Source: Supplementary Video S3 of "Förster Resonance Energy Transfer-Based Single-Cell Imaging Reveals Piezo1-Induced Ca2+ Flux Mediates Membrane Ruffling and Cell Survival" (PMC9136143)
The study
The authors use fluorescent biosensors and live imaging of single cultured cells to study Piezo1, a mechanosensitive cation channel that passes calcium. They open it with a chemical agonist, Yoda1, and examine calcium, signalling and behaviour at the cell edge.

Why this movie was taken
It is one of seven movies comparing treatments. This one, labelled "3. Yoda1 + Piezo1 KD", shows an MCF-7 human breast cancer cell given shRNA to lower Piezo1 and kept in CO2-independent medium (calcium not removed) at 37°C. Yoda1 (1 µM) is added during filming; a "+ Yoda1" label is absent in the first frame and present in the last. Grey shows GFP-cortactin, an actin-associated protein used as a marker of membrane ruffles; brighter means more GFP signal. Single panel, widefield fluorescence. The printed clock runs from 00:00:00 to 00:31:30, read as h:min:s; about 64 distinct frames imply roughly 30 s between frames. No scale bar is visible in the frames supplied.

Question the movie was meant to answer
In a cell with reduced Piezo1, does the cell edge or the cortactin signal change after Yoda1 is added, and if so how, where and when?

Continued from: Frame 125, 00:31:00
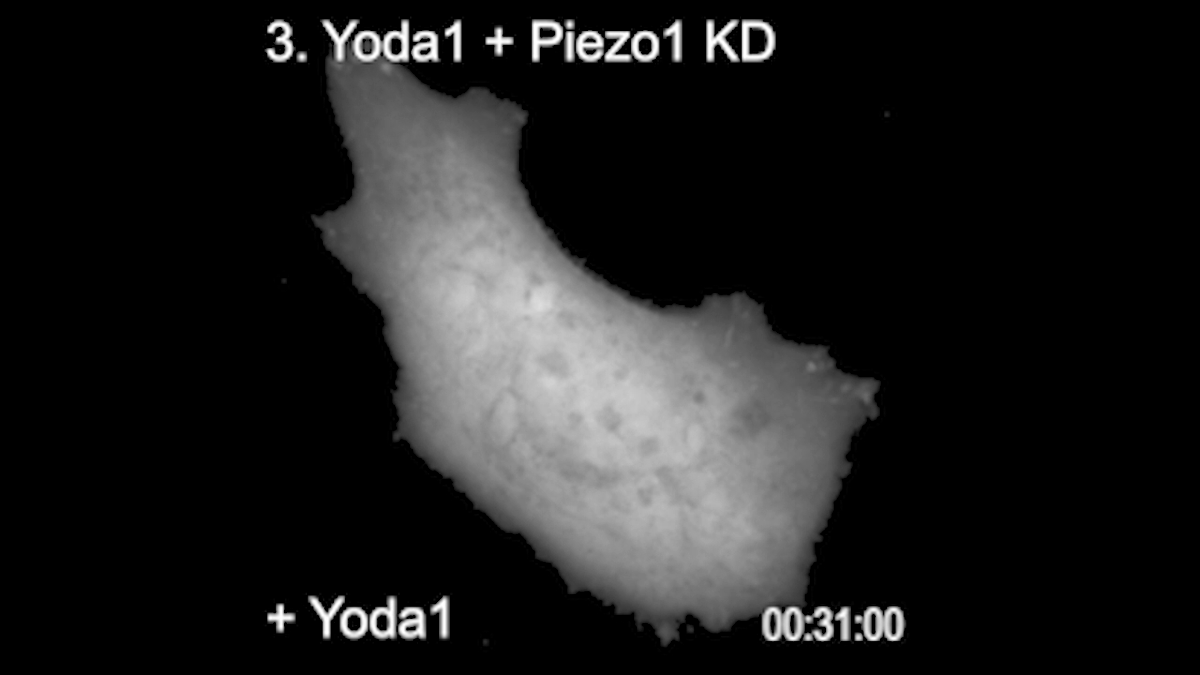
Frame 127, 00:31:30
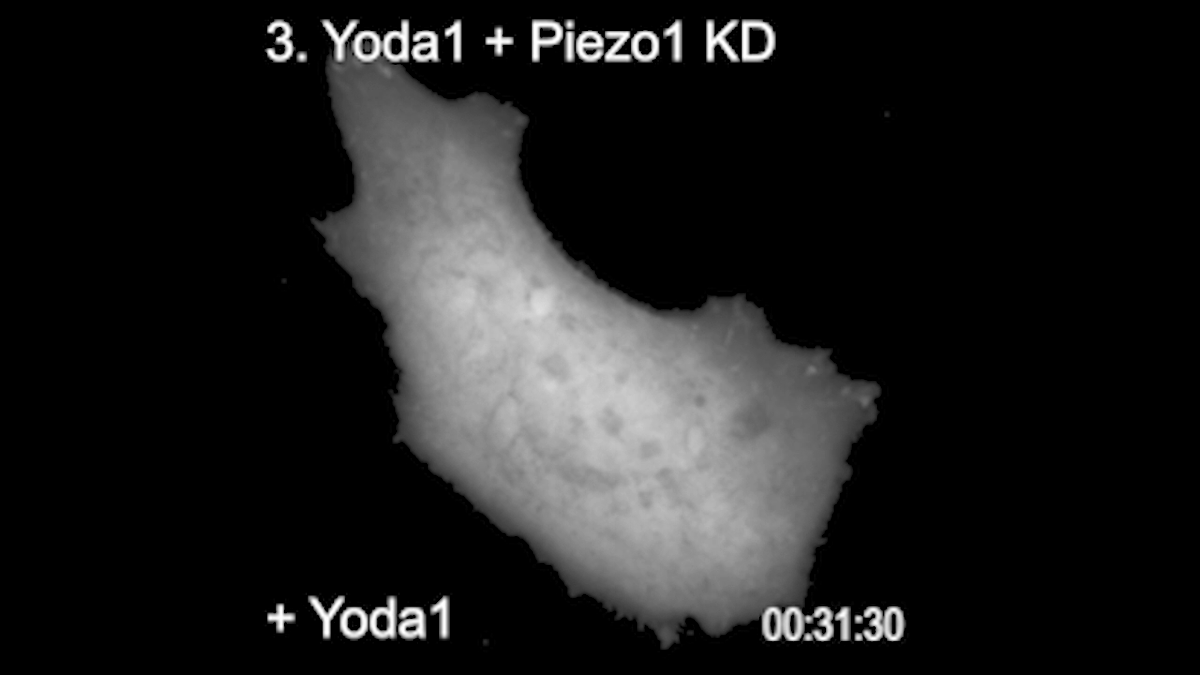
The Piezo1-lowered cell ends the recording, about 26 to 27 minutes into Yoda1, in essentially the same state: GFP-cortactin is still cytoplasmic, with no ruffle or cortactin band at any edge. The arc, both flanks and the internal organelles shift together by a small, similar amount with almost no change in shape, so this is sample or stage movement rather than retraction. Such jitter does not explain the earlier creep of the waist, because flank and arc moved at different times while the lobes at their ends stayed put.

At the broad-end corner the blunt knob persists while the nearby puncta look slightly less clustered. A slight focus change could contribute, but it also fits the earlier turnover of small actin patches or vesicles. The cell finishes about as spread as it began, slightly above its starting area. Nothing here adds a delayed ruffling response, and the probing seen remains local.

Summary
Cortactin binds Arp2/3 and branched actin, so it normally marks edges where actin assembly pushes membrane into ruffles. Piezo1 admits calcium that can reach regulators of this machinery, and Yoda1 opens the channel chemically. In this Piezo1-lowered MCF-7 cell, GFP-cortactin stayed mostly cytoplasmic throughout. The edge was quiet before the drug (00:00:00–00:04:00) and formed no broad ruffle after the Yoda1 label appeared (by 00:05:00).

From about 00:05:30 the outer flank receded faster while the concave arc held, and cell area fell to about 3% below the start by 00:09:00. The arc then moved outward and the cell re-spread, regaining its starting area by about 00:19:00. From 00:12:30–00:14:30 small cortactin puncta gathered at the broad-end corner and neighbouring lobe, and later in the flank lobe and narrow end. A wedge and spike formed at the corner's shoulder (00:15:30–00:17:30); a thin process appeared at its tip by 00:22:00 and swung aside by 00:26:00, and a second had shortened into a knob by 00:29:00. At 00:31:30 the cell was well spread, with irregular corners but no ruffling margin.

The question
The movie answers this partly. Yoda1 produced no visible broad ruffling: at 00:08:00 the margin has no cortactin band or fold, and none forms by 00:31:30. In the paper's Yoda1 cell without knockdown, protrusion begins about three minutes after the label, edge turnover roughly triples, cortactin-rich ruffles form and area rises about 15%. The edge here did change, but modestly: a small contraction that began soon after the label and reversed, then local puncta and fine processes from about eight minutes after it (00:14:00, 00:19:00, 00:27:00). Residual Piezo1, the disturbance of drug addition or spontaneous dynamics could each explain these changes. The result fits a need for ample Piezo1, but one cell per condition shows neither its calcium nor its knockdown level.

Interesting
First, cortactin puncta gather at corners and lobes rather than along the whole edge, and those at the broad-end corner turn over. They could be branched-actin patches or endosomes. I am confident they appear, because interior sharpness is steady as they emerge, although brief focal shifts exaggerate them at 00:18:00–00:18:30. I am unsure of their identity. TIRF imaging with Arp2/3, F-actin and endosomal markers would test this, with vehicle-treated knockdown cells showing whether Yoda1 matters.

Second, the cell contracts slightly after the label and then recovers, and the flank lobe stays in place as the edge beside it recedes, suggesting adhesions pin it under actomyosin tension. I am confident of the shape change and unsure of its cause. Vehicle addition, calcium imaging and myosin inhibition would test the cause; paxillin imaging could locate adhesions.

Third, rounded low-signal areas become more distinct in the cell body and broad end from about 00:11:00 onward. They could be vacuoles or other organelles excluding cortactin, perhaps enlarging, but a focus shift could also reveal them. My confidence in a real change is low. Confocal stacks with membrane, lysosomal and fluid-uptake markers, with and without Yoda1, would distinguish these.

